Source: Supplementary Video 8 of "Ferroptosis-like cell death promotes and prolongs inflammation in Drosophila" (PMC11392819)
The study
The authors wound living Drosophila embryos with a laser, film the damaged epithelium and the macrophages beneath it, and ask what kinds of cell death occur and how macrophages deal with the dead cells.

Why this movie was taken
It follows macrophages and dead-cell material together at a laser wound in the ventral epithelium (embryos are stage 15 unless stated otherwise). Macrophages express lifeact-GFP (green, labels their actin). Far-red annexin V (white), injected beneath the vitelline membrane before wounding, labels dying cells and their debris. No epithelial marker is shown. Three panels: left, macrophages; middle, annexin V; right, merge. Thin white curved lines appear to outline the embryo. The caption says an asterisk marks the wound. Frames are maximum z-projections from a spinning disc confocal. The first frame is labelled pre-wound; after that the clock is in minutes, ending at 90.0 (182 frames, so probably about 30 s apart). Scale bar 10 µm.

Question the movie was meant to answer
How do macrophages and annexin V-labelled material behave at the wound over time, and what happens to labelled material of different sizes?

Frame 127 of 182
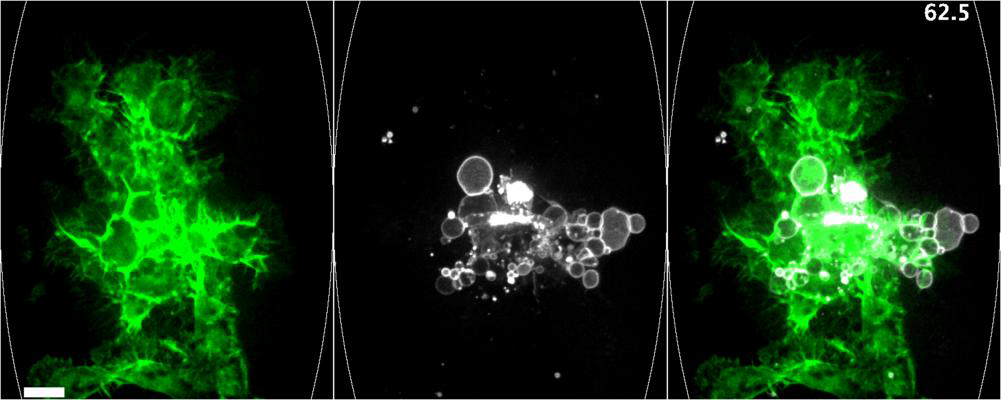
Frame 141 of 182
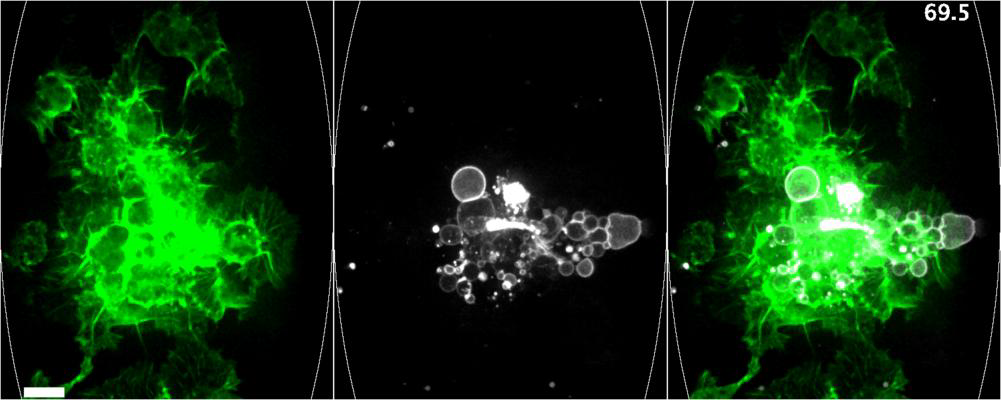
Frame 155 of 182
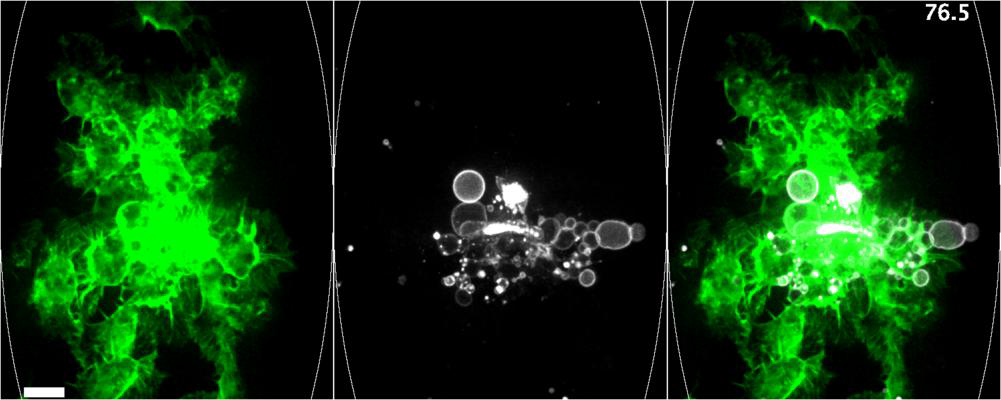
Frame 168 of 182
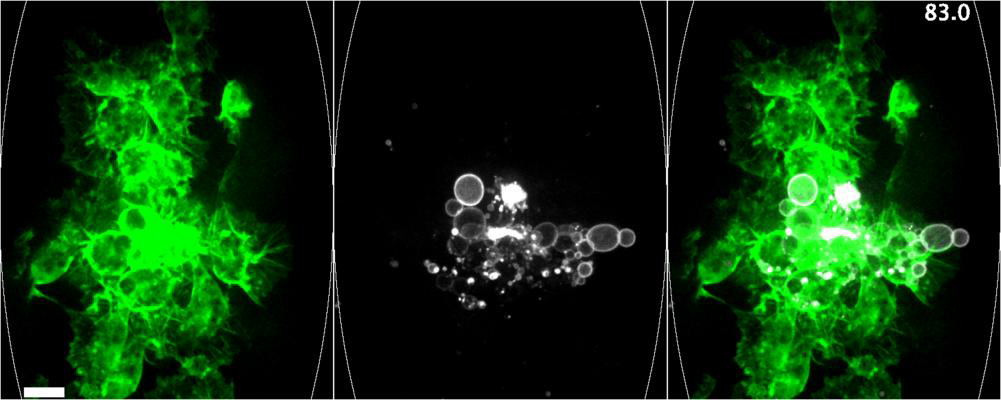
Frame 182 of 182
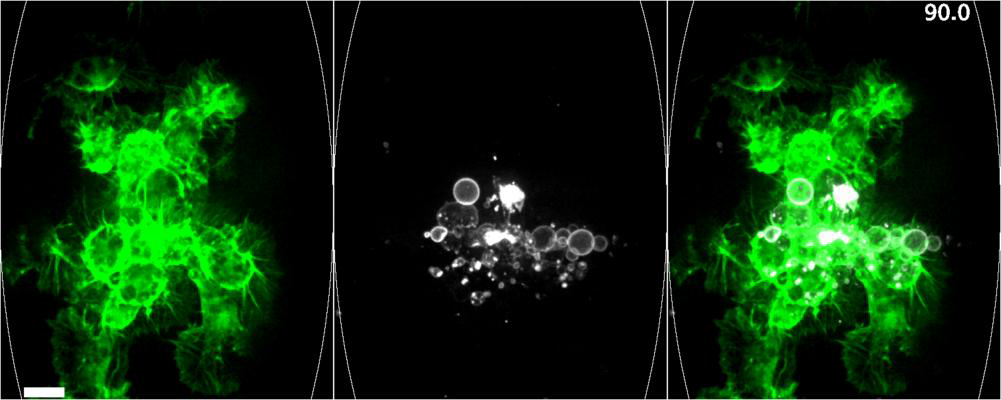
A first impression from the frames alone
A bite-sized vesicle appears between two uneaten sacs, moves to a macrophage and is cupped: possible size reduction by budding. In the frames, a dim vesicle about 4 µm wide appears between the two large sacs at about 82-83 min. It brightens by 84.5 min, reaches the nearest macrophage and lies in an actin ring by 87 min. At 90 min it is smaller, dented and still at that cell's edge. The neighbouring sphere shrinks over the same late period. By rough estimate from the images, the membrane area the sphere loses between about 70 and 90 min (8.4 to 6.3 µm wide) is of the same order as, or larger than, the area of a 4 µm vesicle. Inference: large necrotic sacs may be cleared by shedding vesicles that fit a phagocytic cup. No actin is seen at the birth site, so budding would be passive or driven by distant tension. This is the closest the movie comes to linking an indigestible sac to an edible piece, but origin from the dim sac or arrival from another depth is possible.

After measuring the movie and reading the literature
A late-appearing vesicle is eaten, not visibly budded
In one embryo, a 4 µm bubble of annexin-stained membrane appears beside two large uneaten sacs, brightens over about five minutes and seems to be swallowed by a macrophage; neither sac measurably shrinks when it appears and one suddenly looks bigger, so budding from a sac is not supported, though its real origin is untested.

What could not be tested comes first: whether the vesicle joins either sac in z, which cell it came from, and whether its brightening is annexin binding. These need the z-stack and an epithelial membrane marker. Everything here is one event in one projected movie.

The vesicle is real. A thin ring about 4 µm wide appears at 81.5 min, after a faint trace at 81, in the notch between the bright sphere and the dim sac. It stays 3.8-4.15 µm wide for five minutes while its edge brightens almost linearly. It then travels about 6.5 µm in 2.5 min, a macrophage's actin closes around it by 87 min, and it ends within that cell's outline, 3.3 µm wide and dented. In projection this looks like an ordinary phagocytic cup.

Budding predicts a labelled daughter, a neck and a shrinking parent. The vesicle starts far dimmer than either sac and no neck is seen. The dim sac does not measurably shrink, although its fit is noisy. The sphere, after shrinking 0.08 µm per frame, gains about 0.7 µm between frames 163 and 164 and stays above its old trend. Its upper rim dims by 13% but its lower rim does not. None of three other sacs steps and the field does not shift. Comparing only early and late sphere sizes hid the jump. The claim that the birth site lacks actin cannot be upheld, because bright actin overlies or underlies it.

The favoured reading is a nearly unstained late bleb or cell fragment that became accessible to annexin, stained and was eaten (about 0.55). Two other bodies in this movie also brighten, one measured and one by eye, but the measured one is slower, and small dim bodies in Videos 2 and 7 stay dim; one hangs on a thread from a bright corpse. Arrival from another depth remains possible: a simulation argues against it for the faint early frames but not for the later brightening.

The paper already reports that large corpses are rarely swallowed whole while smaller debris is eaten (Fig. 5e), and this vesicle fits the eaten range. The parts read do not discuss its origin or the sphere's enlargement; Extended Data Figs 2-6 were not opened. The enlargement, perhaps fusion with unstained membrane, perhaps flattening, is the one point left to follow up.

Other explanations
1. Budding from the bright sphere: about 0.08. For: contact at the flattened lower-left edge, same minute. Against: sphere size rises; vesicle rim starts at 38 beside about 200; sphere was already shrinking for 10 min with no vesicle.
2. Budding from the dim sac: about 0.14. For: touching; weak label; sac fit noisy. Against: no drop at birth; vesicle starts below half the sac rim (38 against 88) and ends about twice as bright; no neck. A 4.1 µm sphere needs about 53 µm2, equal to a fall from 8.2 to about 7.1 µm if the sac were a sphere; folds could hide this.
3. Arrival from another depth: about 0.18. Against: simulated entry through the stack edge gives a small centre-bright cap while the rim is faint, unlike frames 165-167. Limits: with the broader blur, the model gives a near-full-size ring with ratio 0.64 at about two-thirds of final brightness, so the later brightening is not discriminated; the frame 164 ratio near 1 fits entry; travel through scattering tissue was not simulated.
4. Focus step, splice or display change at frame 164: about 0.03. No global shift; 0 of 3 control sacs step.
5. For the sphere step only: flattening by the emerging vesicle or another neighbour. The offset outlasts the vesicle's departure, but persistent flattening cannot be excluded without z.

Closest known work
PMC11392819 (opened; source, and the only paper opened): same movie; size-limited uptake, and bursting of corpses into edible debris. Left over: the arrival and staining time course of one vesicle, and one sphere's sudden size gain.
Seen as search abstracts only, not opened: PMC12716991 (target tension sets nibbling versus swallowing by macrophages), PMC7262594 (two engulfment modes in Drosophila embryo macrophages, apoptotic corpses), PMC12500960 (phosphatidylserine exposure and membrane gaps in ferroptosis). No claim of novelty rests on these.

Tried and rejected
Splice, drift or focus jump at frame 164: no global shift, control sacs steady. Entry through the stack edge: simulation disagrees with the early frames but cannot judge the later ones. Pre-existing dark void before frame 164: not distinguishable, so inconclusive. Membrane bookkeeping from first and last sphere sizes: misleading, because the sphere shrinks before birth and jumps up at birth. Early left-sac box percentiles were contaminated by bright neighbours; that case is by eye only. Circle fits before frame 110, and partial-outline fits to about 137, are not relied on. Actin ring fraction alone is not a clean cup measure, because overlap gives about 0.5 before departure.

